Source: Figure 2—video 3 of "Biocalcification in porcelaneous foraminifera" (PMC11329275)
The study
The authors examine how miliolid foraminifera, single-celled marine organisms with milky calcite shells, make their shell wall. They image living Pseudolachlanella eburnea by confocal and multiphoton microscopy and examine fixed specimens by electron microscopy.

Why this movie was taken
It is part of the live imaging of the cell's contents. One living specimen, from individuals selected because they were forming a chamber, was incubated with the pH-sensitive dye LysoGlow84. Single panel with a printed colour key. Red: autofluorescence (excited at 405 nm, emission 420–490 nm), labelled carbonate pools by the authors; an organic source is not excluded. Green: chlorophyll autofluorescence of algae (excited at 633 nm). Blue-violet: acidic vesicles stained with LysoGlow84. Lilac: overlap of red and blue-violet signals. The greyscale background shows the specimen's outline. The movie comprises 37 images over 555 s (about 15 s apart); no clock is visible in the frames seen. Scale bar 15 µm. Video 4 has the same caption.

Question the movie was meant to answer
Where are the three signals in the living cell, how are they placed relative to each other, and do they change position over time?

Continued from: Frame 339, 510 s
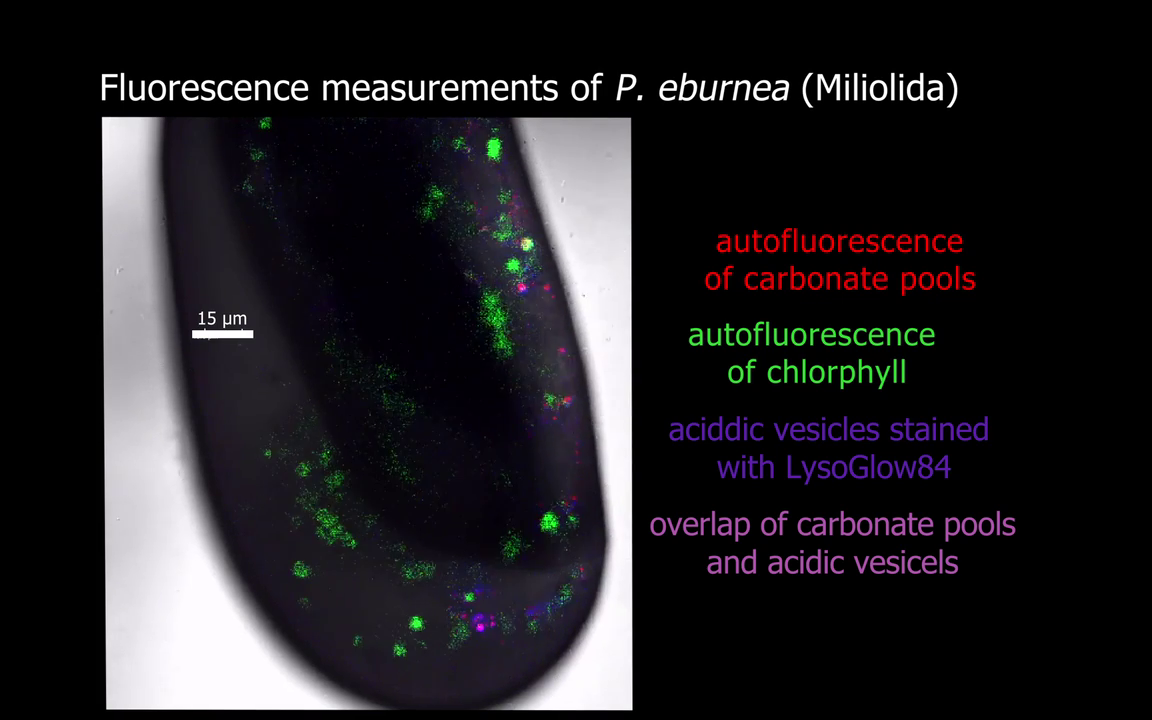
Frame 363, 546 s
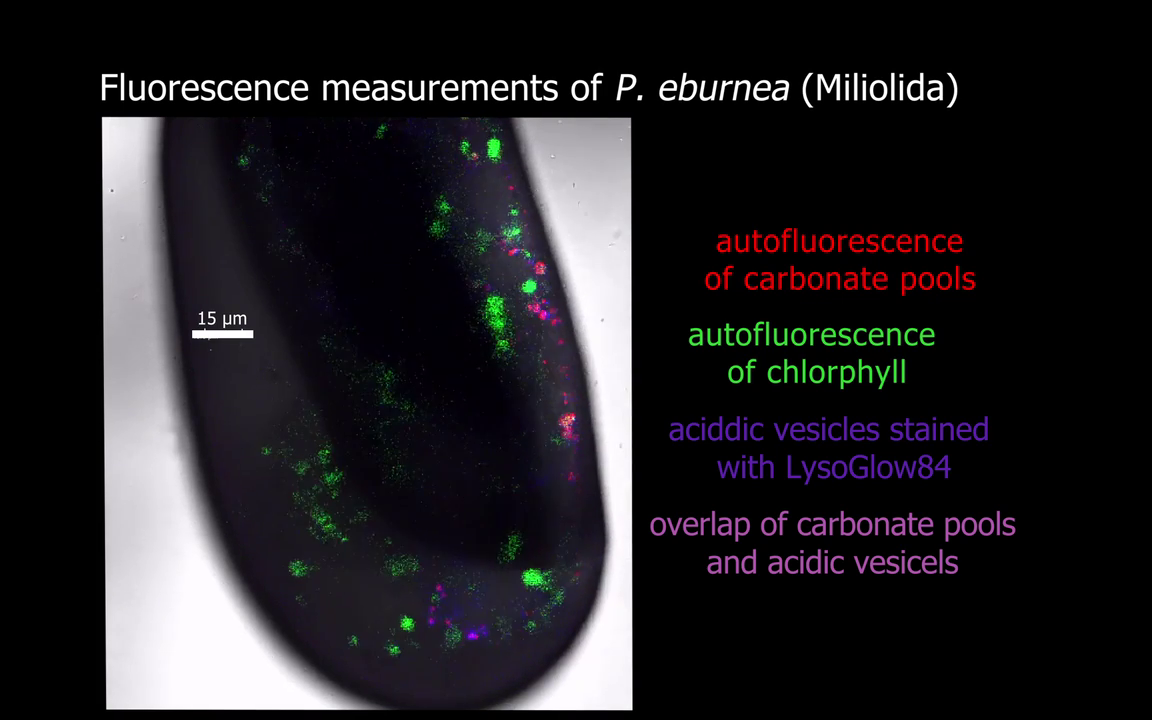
The cell keeps feeding carbonate-labelled cargo down the flank, and one small body appears to overtake another. These are the images of about 170–215 s again. The convoy advances about 6–7 µm in order, but its leading double-labelled spot becomes several small spots, mostly with carbonate signal and some LysoGlow84 contact. That weakens my single-compartment reading in favour of a loose cluster. The rear alga's chlorophyll fades while its carbonate signal remains, suggesting two overlapping bodies that turned or shifted in depth.

Farther along, a mixed carbonate–chlorophyll aggregate strengthens and moves on about 3–4 µm in the last step, too quickly to be new mineral. Near the bend, a small alga with carbonate at its rear probably passes the larger one by 528 s, at about 1 µm per second, then leaves view; the larger one slows after its initial 9 µm step. Independent motor attachment would explain both.

At the rounded end, double-labelled spots drift about 4 µm toward the opposite flank, while the compact overlapping group becomes mainly LysoGlow84. Depth could explain that without carbonate dissolving. Outer algae creep 1–3 µm, and the deep body barely moves.

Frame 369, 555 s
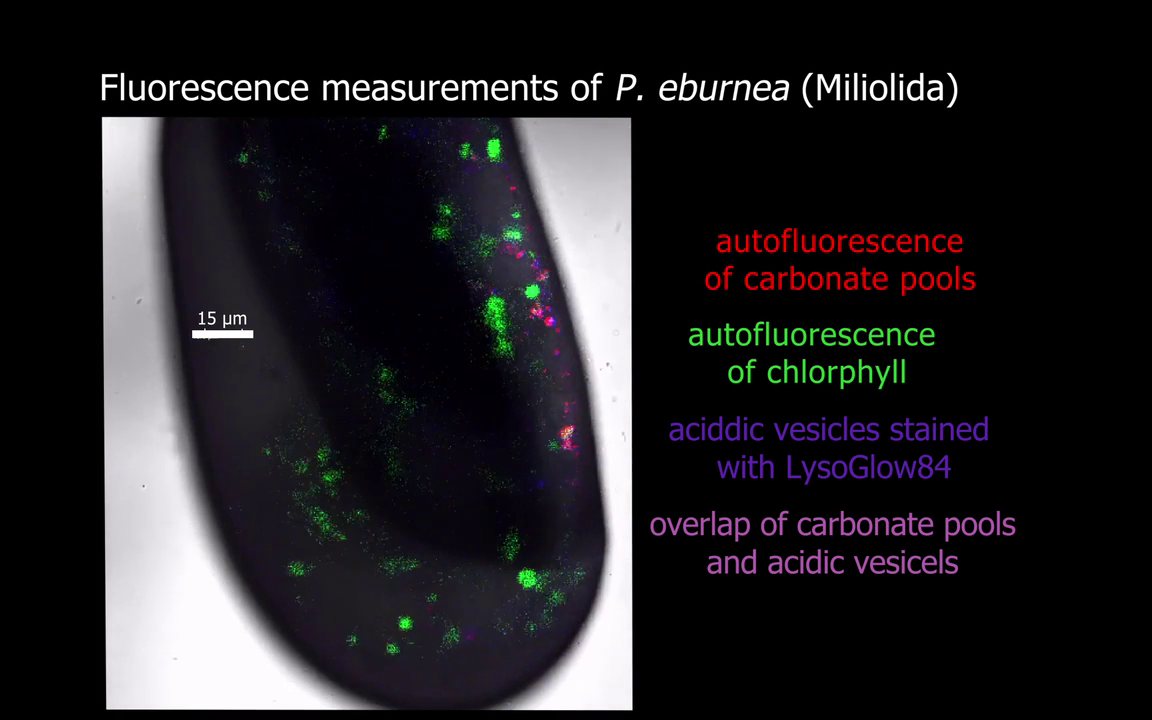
The cell keeps moving cargo down the carbonate-rich flank, while a vesicle-rich layer at the rounded end leaves view. In this single image step, LysoGlow84 and carbonate-labelled spots there vanish together apart from a faint remnant, while neighbouring algae stay visible and shift only 1–2 µm. Acidic vesicles losing their pH should not also remove the carbonate signal, so local movement out of focus is likelier than neutralisation or dissolution.

On the flank, the mixed carbonate–chlorophyll aggregate advances about 3 µm and keeps its signals. The convoy moves about 1–3 µm, and one leading spot still pairs carbonate with LysoGlow84.

This is the disappearance already seen at 210–216 s, shown again, so it happened once. Across the recording, carbonate pools stay mobile along the flank and only intermittently overlap acidic vesicles.

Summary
*Pseudolachlanella eburnea* moves algae, putative carbonate pools and acidic vesicles as separate cargoes within a stationary shell. The second pass starts earlier in the recording: 338–555 s repeats 0–217 s image for image, so 244–338 s comes before the opening state. In that order, outer algae at the rounded end first converge from both sides (265 s), stall and turn (293 s), then all stream toward the opposite flank, fastest at about 1–2.5 µm per image near 0–35 s and well under 1 µm by 216 s. Meanwhile the carbonate-rich flank brings in a mixed aggregate and a double-labelled spot (274–320 s). An alga slides past the spot (347 s, and from 0 s), the aggregate surges ahead and the spot follows in stops and starts (to 107 s). More mixed cargo follows (134–235 s) and spreads out. Motor transport on microtubules fits, but neither was imaged. The recording's 15 s intervals play in about 9 s, so true speeds are about 1.7 times lower than the labels imply. No wall growth or vesicle release was seen.

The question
The movie answers this partly. Position is clear: carbonate-labelled bodies concentrate just inside one flank and at the bend (0, 265, 374 s), chlorophyll is widespread, and LysoGlow84 marks sites along the flank, bend and rounded end (179 s). Neither carbonate nor LysoGlow84 signal rises clearly above background on the opposite flank. Overlap depends on place: counting every image, strong LysoGlow84 accompanies about one in ten carbonate-labelled bodies on the flank but about half at the bend and rounded end. Movement is clear too: cargo travels down the flank at differing speeds. Whether overlap means one compartment, touching vesicles or stacking is unresolved in a single optical plane. The windows may also share signal: video 4's caption puts LysoGlow84 at 440–470 nm, inside the carbonate window, and the dye emits at about 360–520 nm, although its excitation is weak near 400 nm [PMC4344609]. The movie cannot confirm that the autofluorescence is carbonate, or that the pools feed the wall.

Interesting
1. The cell keeps carbonate-labelled bodies along one flank. This could be a delivery lane for wall material, or uneven visibility through the shell; the second specimen, in video 4, also concentrates them along one flank and near its bend. I am fairly sure of the pattern, not its cause. Image full depth, rotate the specimen, and compare individuals that are not building chambers.

2. Streaming can reverse, and neighbouring cargoes stop, surge and overtake (265–347 s; 188 s). Local flow and independent motor attachment probably both act. I am confident of the reversal and the differing speeds, less of the mechanism. Track them in faster volumetric imaging with and without nocodazole.

3. Carbonate signal often accompanies chlorophyll or LysoGlow84, yet can part from them: at the bend it shifts to one edge of a triple-labelled body and then goes, leaving chlorophyll with LysoGlow84 (265–338 s). That suits an acidic food vacuole beside a carbonate-labelled body, which could itself be digestive residue. My confidence is low, since depth and sequential scanning can mimic or hide overlap. Use single-label controls, simultaneous detection, fluorescence lifetime and Raman spectra, then correlative electron microscopy of the same body.

